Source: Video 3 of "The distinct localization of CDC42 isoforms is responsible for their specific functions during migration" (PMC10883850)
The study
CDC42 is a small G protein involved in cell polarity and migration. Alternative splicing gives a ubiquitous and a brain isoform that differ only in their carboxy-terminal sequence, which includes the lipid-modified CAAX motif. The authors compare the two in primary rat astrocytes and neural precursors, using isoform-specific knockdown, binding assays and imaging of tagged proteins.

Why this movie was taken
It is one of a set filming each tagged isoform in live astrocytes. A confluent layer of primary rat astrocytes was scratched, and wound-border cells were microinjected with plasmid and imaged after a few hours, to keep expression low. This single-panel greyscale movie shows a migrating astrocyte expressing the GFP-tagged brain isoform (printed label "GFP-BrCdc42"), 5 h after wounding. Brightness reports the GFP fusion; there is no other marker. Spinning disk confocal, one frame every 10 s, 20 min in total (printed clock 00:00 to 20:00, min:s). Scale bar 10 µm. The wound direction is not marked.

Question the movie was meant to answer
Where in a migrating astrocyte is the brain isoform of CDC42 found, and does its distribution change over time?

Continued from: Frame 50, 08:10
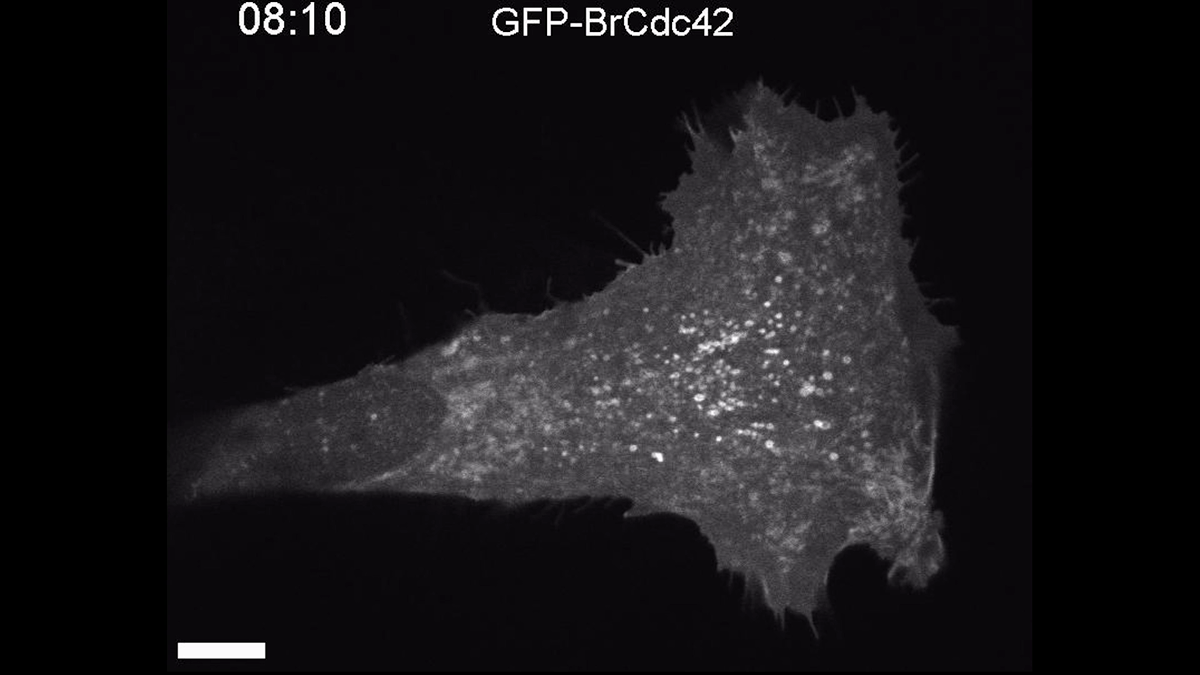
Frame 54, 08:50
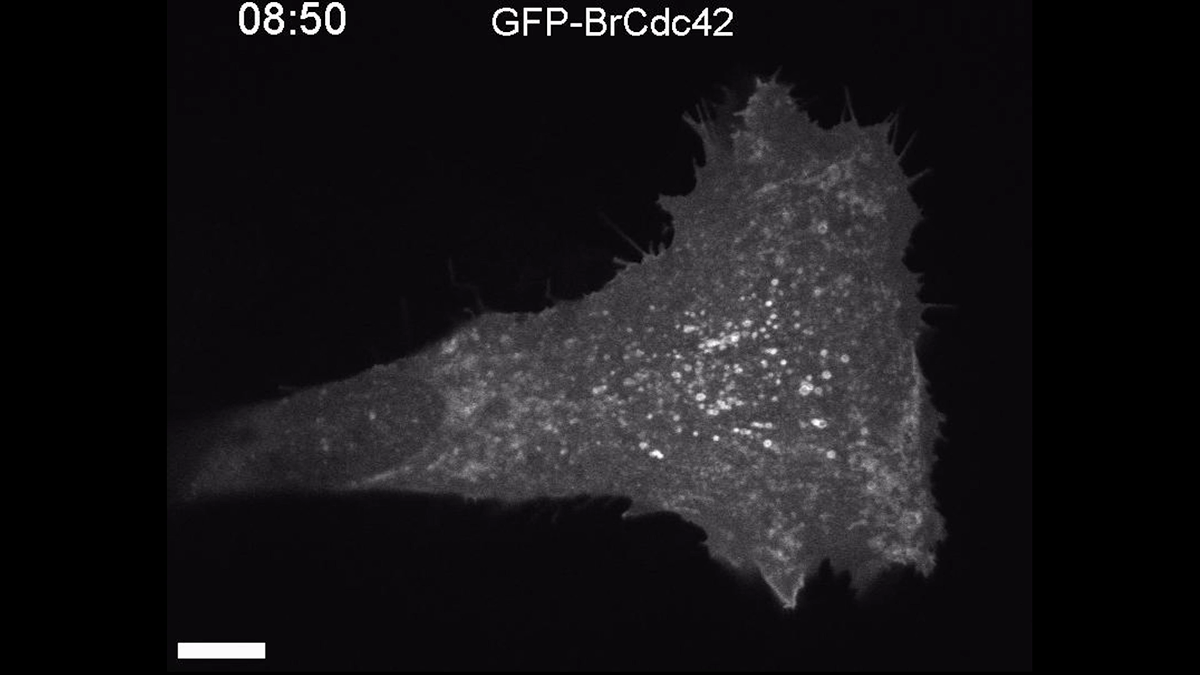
The astrocyte is rebuilding its crumpled corner while neighbouring margin retracts, and GFP-BrCdc42 again lights the withdrawing edges. A lobe spreads from the corner by 08:20. Its edge then tightens onto a sharp line at 08:30, and the corner flattens as a dim, finely spiked lamella grows into the adjoining notch, advancing about 5 µm by 08:50. Meanwhile the flank lamella across that notch narrows from a blunt lobe to a point, gaining a bright rim as it shrinks, probably because its membrane curls or thickens.

The mid-front lamella pulls back about 3-4 µm, leaving a thin strand, and the bright line sits at the edge through 08:30. By 08:50 dim membrane extends 1-2 µm beyond the line, which broadens and fades, consistent with a fold left behind renewed protrusion.

Behind the corner, the mesh opens into sparser streaks and ring-like profiles, as expected if compressed membrane relaxes; uptake remains possible, but no ring can be traced from a fold. The large ring vesicles stay put throughout.

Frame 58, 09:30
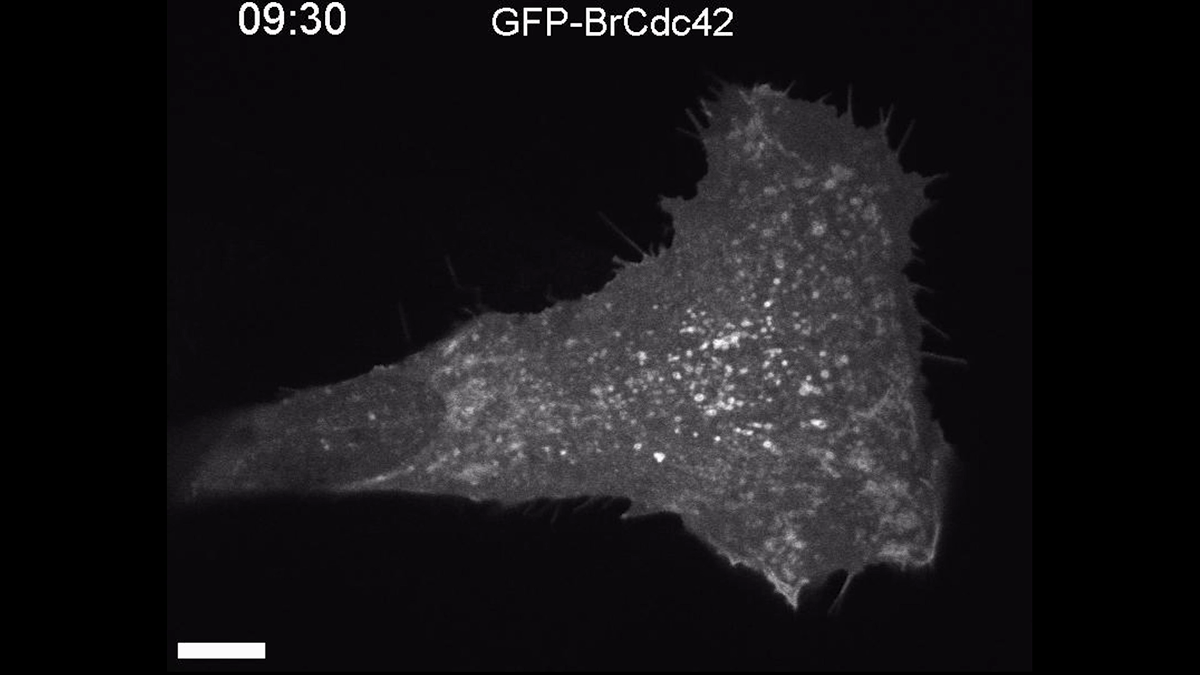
The astrocyte repeats its protrusion-retraction cycle at the corner beside the mottled patch, and here the order is clear. A dim lamella advances past the old bright line by 09:00-09:10, blurs at 09:20 as a faint GFP-BrCdc42 arc appears, and the arc sharpens at 09:30 as the corner draws in. The isoform thus again brightens after advance, during lifting or withdrawal.

The old line breaks up into straight strands that form a V by 09:10 and a branched figure by 09:30, several micrometres behind the new margin. This supports folds being carried rearward; actin-supported membrane ridges could look the same, and no vesicle forms from them.

The lamella in the adjoining notch fills in by 09:10, then withdraws, leaving a probable retraction fibre. The opposite corner broadens between its spikes while its tip recedes slightly and brightens.

The vesicle cluster stays put. The prenuclear pool looks sharper and many rings more filled, probably another slight focus shift.

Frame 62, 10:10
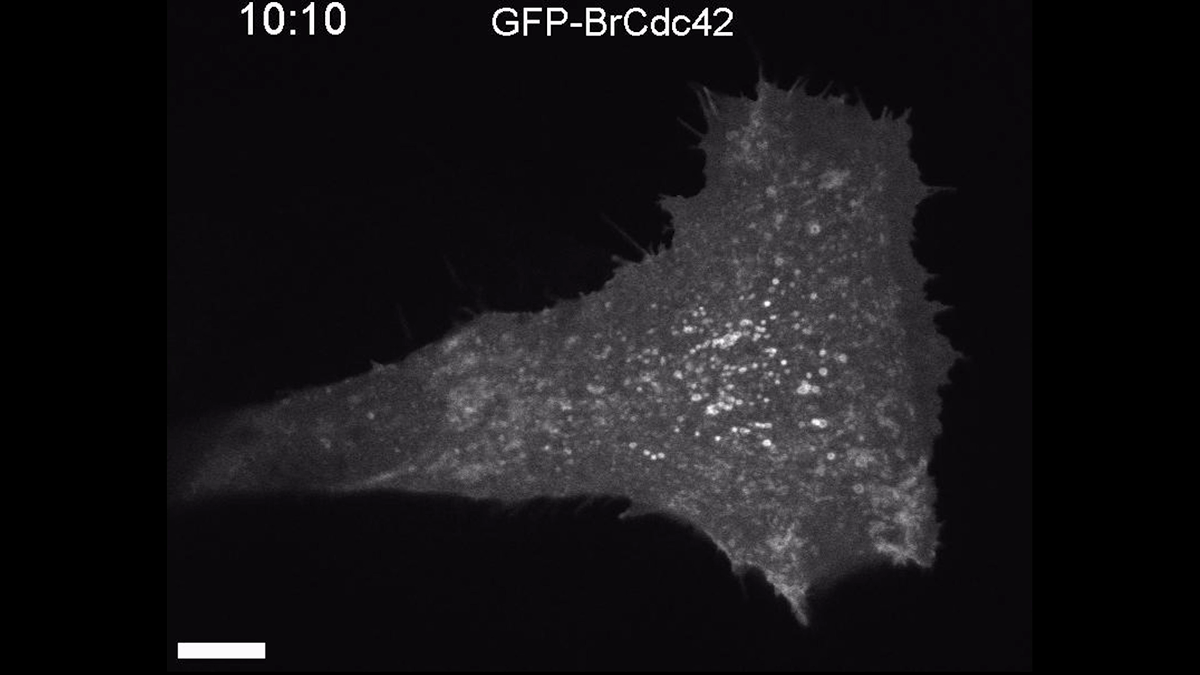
The astrocyte completes the corner cycle that began with the arc at 09:30, and GFP-BrCdc42 membrane appears to move from the edge into the patch behind it. The arc sharpens into a line along the drawn-in margin by 09:50. By 10:00 dim membrane lies ahead of it, and by 10:10 the line has given way to a brighter mesh reaching a short-spiked edge. This fits a fold collapsing rearward as protrusion resumes, but no ring is seen pinching from it. The older branched strands shrink to faint loops, so such folds seem to disperse within about a minute.

Elsewhere dim lamellae gain ground: about 3 µm along the front margin, with similar filling at the far corner and across the notch, where the retraction fibre is absorbed.

Among the vesicles, one compact bright body separates into three spots, so it was probably a loose cluster rather than one vesicle dividing. The other large rings stay put. They look hollow again while the prenuclear pool softens, another focus shift.

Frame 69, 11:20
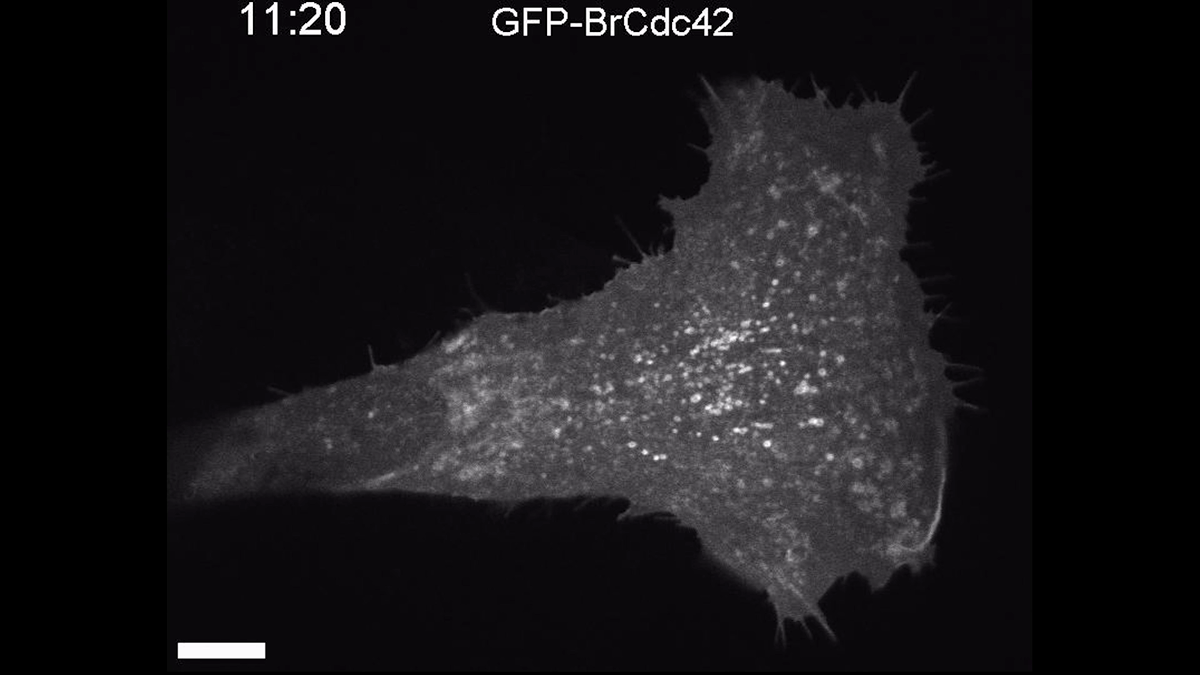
The astrocyte runs another cycle at the corner beside the mottled patch, this time with more of the edge brightening together. From 10:20 to 10:40, dim lamella spreads outward as the bright mesh behind it thins, as expected if folded membrane flattens. The corner is smooth and blurred by 11:00. A GFP-BrCdc42 arc appears by 11:10, then sharpens and lengthens to more than 10 µm by 11:20 as the edge draws in slightly. Around its lower end, a dim, spiked margin lies ahead of it, favouring a fold over a rim, though recruitment is not excluded.

The mid-front runs its own excursion: a dim lobe gains about 2 µm by 10:50, its centre darkens for about 30 s, probably as thin membrane lifts off the focal plane, and it draws back about 2 µm by 11:20, exposing spikes. No bright line forms along this stretch, so withdrawal alone does not light the edge; whether the sheet folds may matter more.

As the mesh clears, a few hollow rings remain in place for about a minute, so they are probably vesicles rather than transient folds; their origin is unresolved. The pointed extension across the notch splays into several spikes while the adjacent flank fills by about 3 µm. The vesicle cluster stays put; the sharper prenuclear pool and nuclear border probably reflect focus again.

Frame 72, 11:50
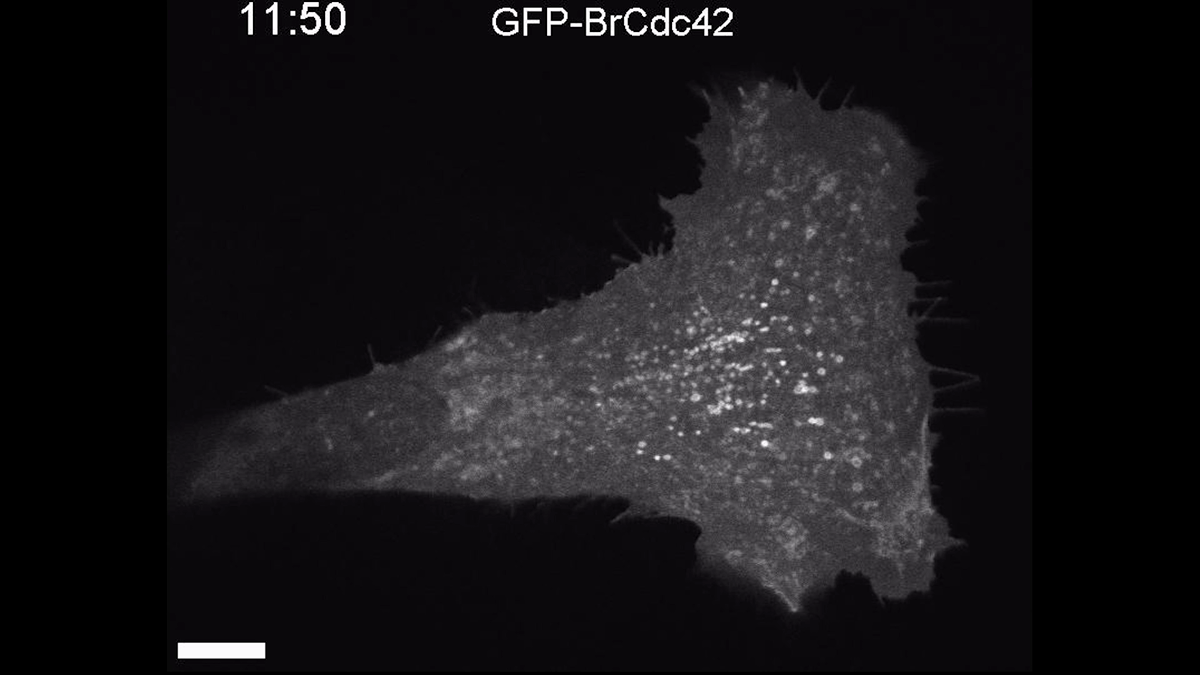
The astrocyte enters the withdrawal phase of its corner cycle, and the long GFP-BrCdc42 arc breaks down from its lower end. That end becomes mottled mesh by 11:30, while the upper part stays a sharp line as the front margin draws back about 2 µm, exposing straight strands that are probably retraction fibres. By 11:50 the line has faded, curved strands arch several micrometres inward, and a dim lamella fills between the corner's spikes. Membrane probably collapses inward while protrusion restarts, with no visible uptake.

Across the notch, the splayed extension loses its spikes and retracts about 3 µm to a bright-edged point. The far front corner does the opposite, rounding into a smooth, blurred lamella without an arc.

Most ring vesicles hold position, but two spots near the rear of the cluster move quickly. One runs about 4 µm toward the nucleus from 11:20 to 11:40, passing a stationary neighbour, then stops; the other shifts about 2 µm the opposite way in 10 s. Speeds near 0.2 µm/s, in both directions and beside static vesicles, suit motor-driven transport, so the cluster is restrained rather than immobile. The softer prenuclear pool again suggests a focus change.

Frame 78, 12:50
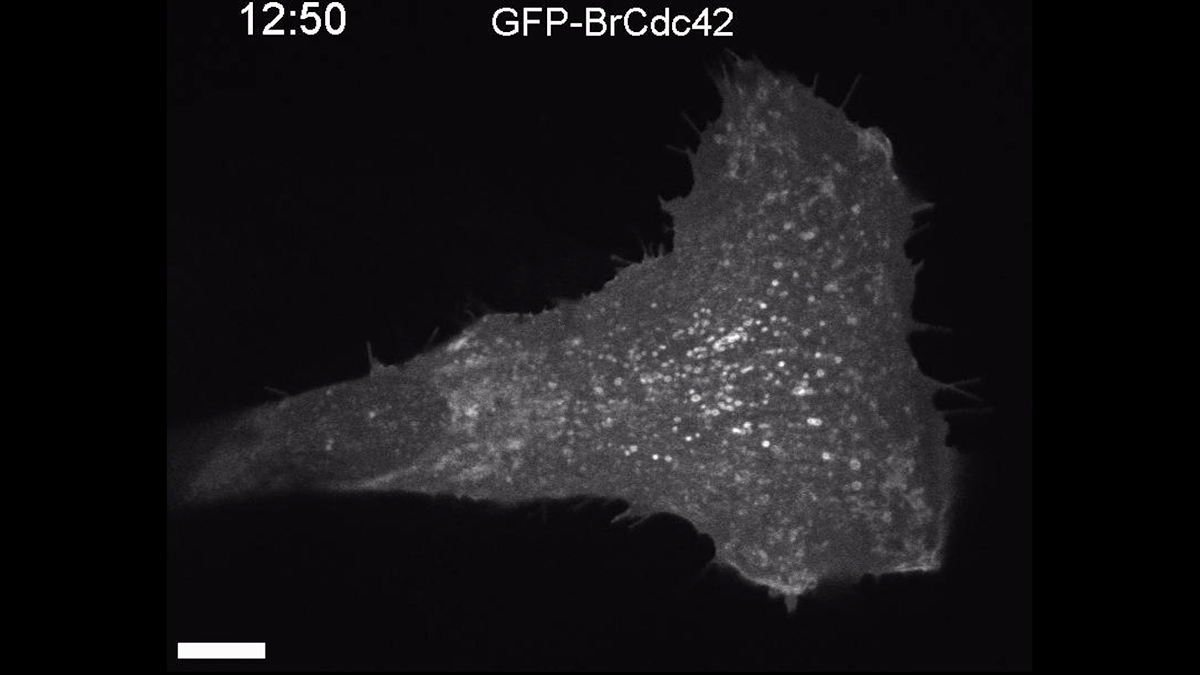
The astrocyte completes a full cycle at the corner beside the mottled patch, again marking its withdrawal with GFP-BrCdc42. Folded membrane forms a bright mesh by 12:00, which disperses over about 30 s as dim lamella spreads and spikes. The corner turns smooth and blurred by 12:30, and by 12:50 sharp lines border its front and lower edges as the latter draws in several micrometres. Arcs here are now about 90-110 s apart, so the earlier one-minute rhythm was only approximate.

Two hollow rings just behind the mesh stay put while it disperses, separating lasting vesicles from transient folds. Across the notch, the pointed extension's flank withdraws onto a bright line, while a small dim knob projects beyond its tip.

The far corner, smooth and arc-free at 11:50, gains an arc by 12:00-12:10, then crumples into a bright fold by 12:50. The adjacent tip meanwhile extends about 3 µm without an enriched rim, so neighbouring margins still act independently. The main vesicle cluster holds its arrangement.

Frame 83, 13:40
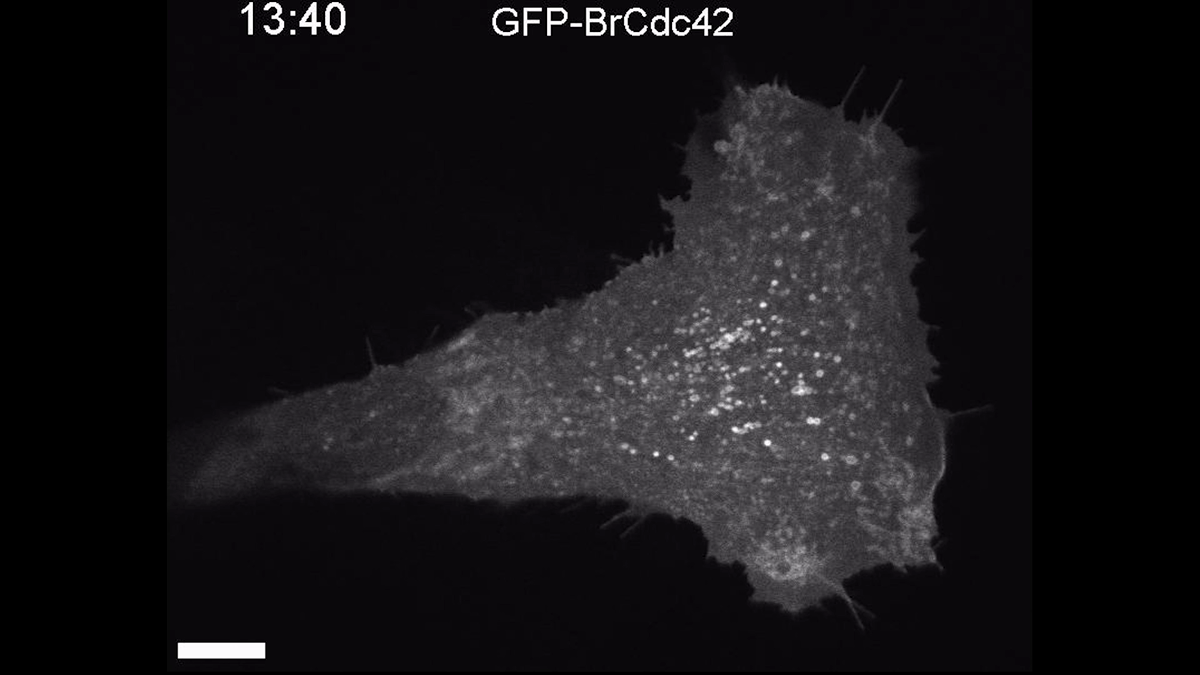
The astrocyte carries the same fold-and-respread cycle through three parts of its fan, slightly offset in time. Across the notch, the GFP-BrCdc42 line sharpens at 13:00, breaks into mesh by 13:10-13:20, and a dim lobe then spreads about 2-3 µm beyond it. The corner beside the patch follows: its line is sharpest at 13:10 and gives way to mesh over the next 20-30 s, while an arc persists further up the front margin. At the far corner, the crumpled fold disperses by 13:20-13:30 as a dim lamella with long filopodia replaces it, while the adjacent tip retreats about 3 µm.

Ring-like profiles lie in the mesh across the notch, and larger ones, over 1 µm wide, are conspicuous beside the far tip at 13:40. They could be new macropinosomes, but closure is not seen, and folds or a focus change could look similar.

The vesicle cluster and its row hold their arrangement; the prenuclear pool softens, probably with focus.

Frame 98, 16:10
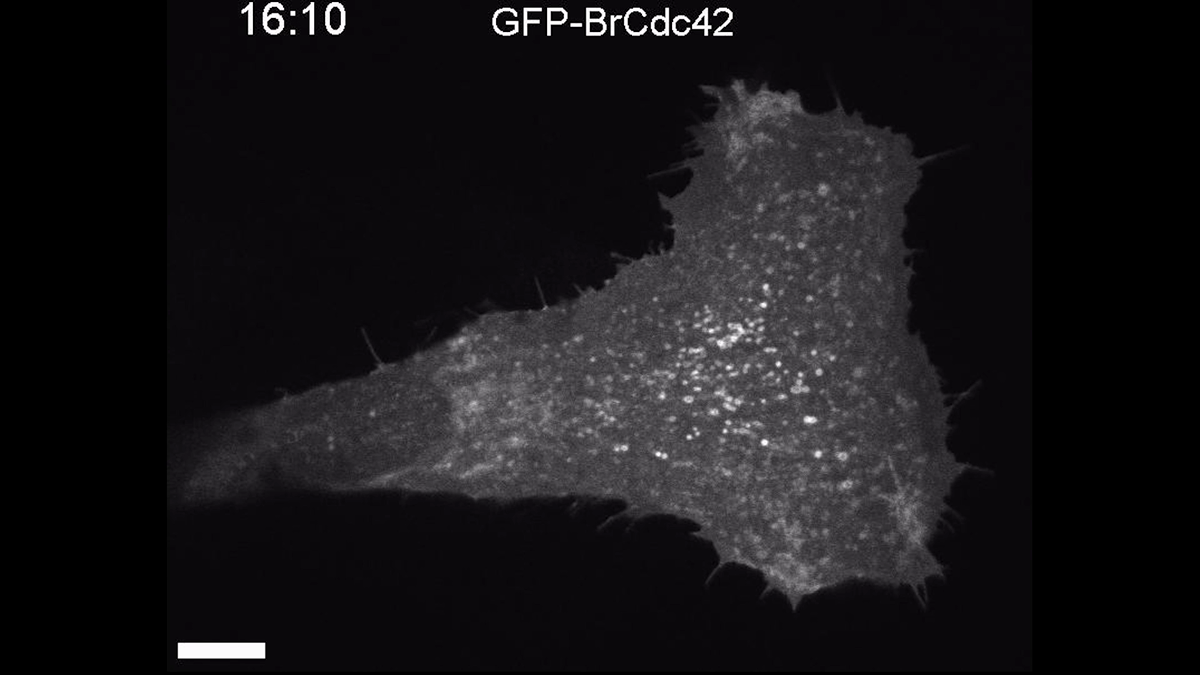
The astrocyte keeps cycling its margin with little net advance, and each front region keeps its own timing. At the corner beside the patch, the old GFP-BrCdc42 line fades by 14:30 as a dim lobe spreads, reaching about 4 µm by 14:50. The lobe blurs at 15:00 and is lost by 15:10, when a shorter arc appears; this sharpens at 15:20-15:40. By 16:10 dim lamella lies several micrometres ahead of a branched figure of straight strands, like the one at 09:30: probably folds or actin-supported ridges left behind the renewed front. The lobe across the notch brightens along its edge at 14:30 and again at 15:40, while the far corner shows only a brief line near 15:20.

The far tip instead crumples. Its edge breaks into small folded lobes by 14:10, and a dense bright mesh builds behind them through 16:10, probably because collapsed membrane accumulates where the edge fails to respread. The large rings there are indistinct by 14:00, so the earlier macropinosome suggestion gains no support; refolding or focus could explain them.

Most vesicles stay in the cluster, but two spots near its rear draw together over about a minute and remain paired, perhaps tethered. The prenuclear pool and nuclear border look sharper, again probably focus.

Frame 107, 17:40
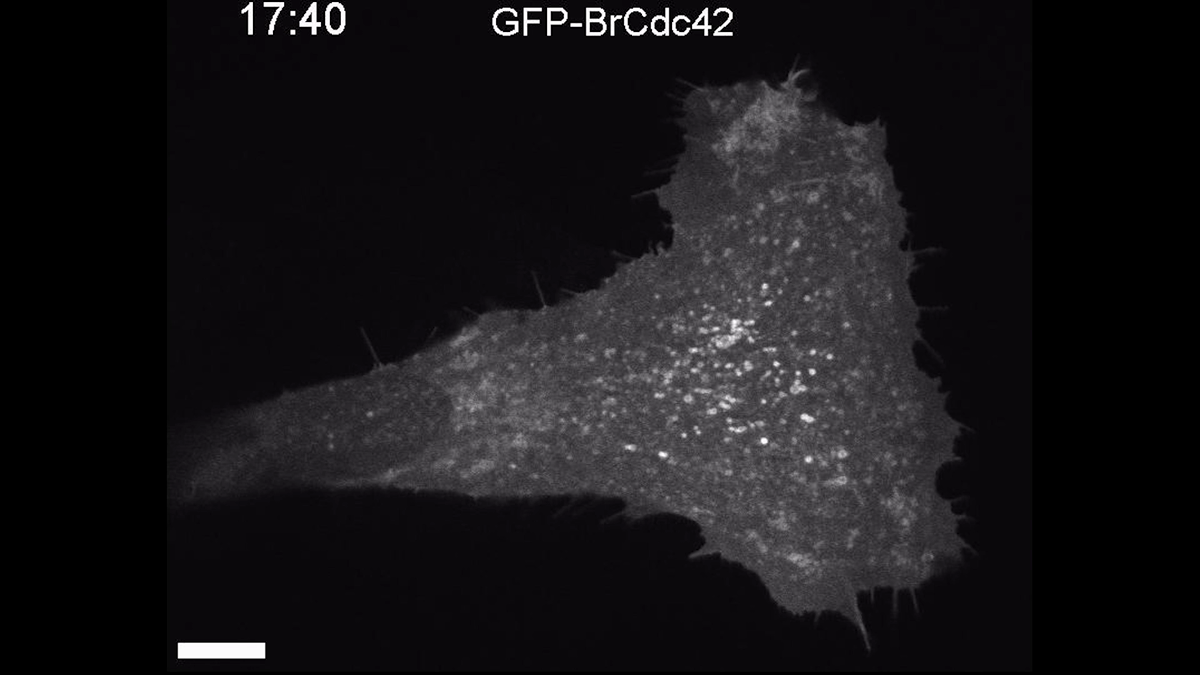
The astrocyte moves its fold-and-respread cycle to the far front corner, where GFP-BrCdc42 repeats the established order. That corner turns smooth and blurred at 16:20, gains an arc by 16:30-16:40, and draws in about 3 µm as the line breaks into mesh by 17:10. Straight strands then lie behind its margin, as they did beside the patch, so these probable folds or ridges are not peculiar to one corner. The dense mesh at the neighbouring far tip brightens further.

Beside the patch, the branched strands condense into a compact oval about 3 by 4 µm by 16:40. It stays nearly in place for about 40 s, loosens at 17:30 and has dispersed by 17:40. Its interior is a fine net rather than a hollow lumen, so it suits collapsed membrane relaxing better than one large macropinosome. No new arc is evident here. Instead, the lobe across the notch and the flank beside the far tip spread about 2-4 µm as dim lamellae, leaving brighter membrane behind them.

The vesicle cluster and prenuclear pool persist. One front ring acquires an adjoining elongated profile, perhaps a tubule or a neighbouring vesicle.

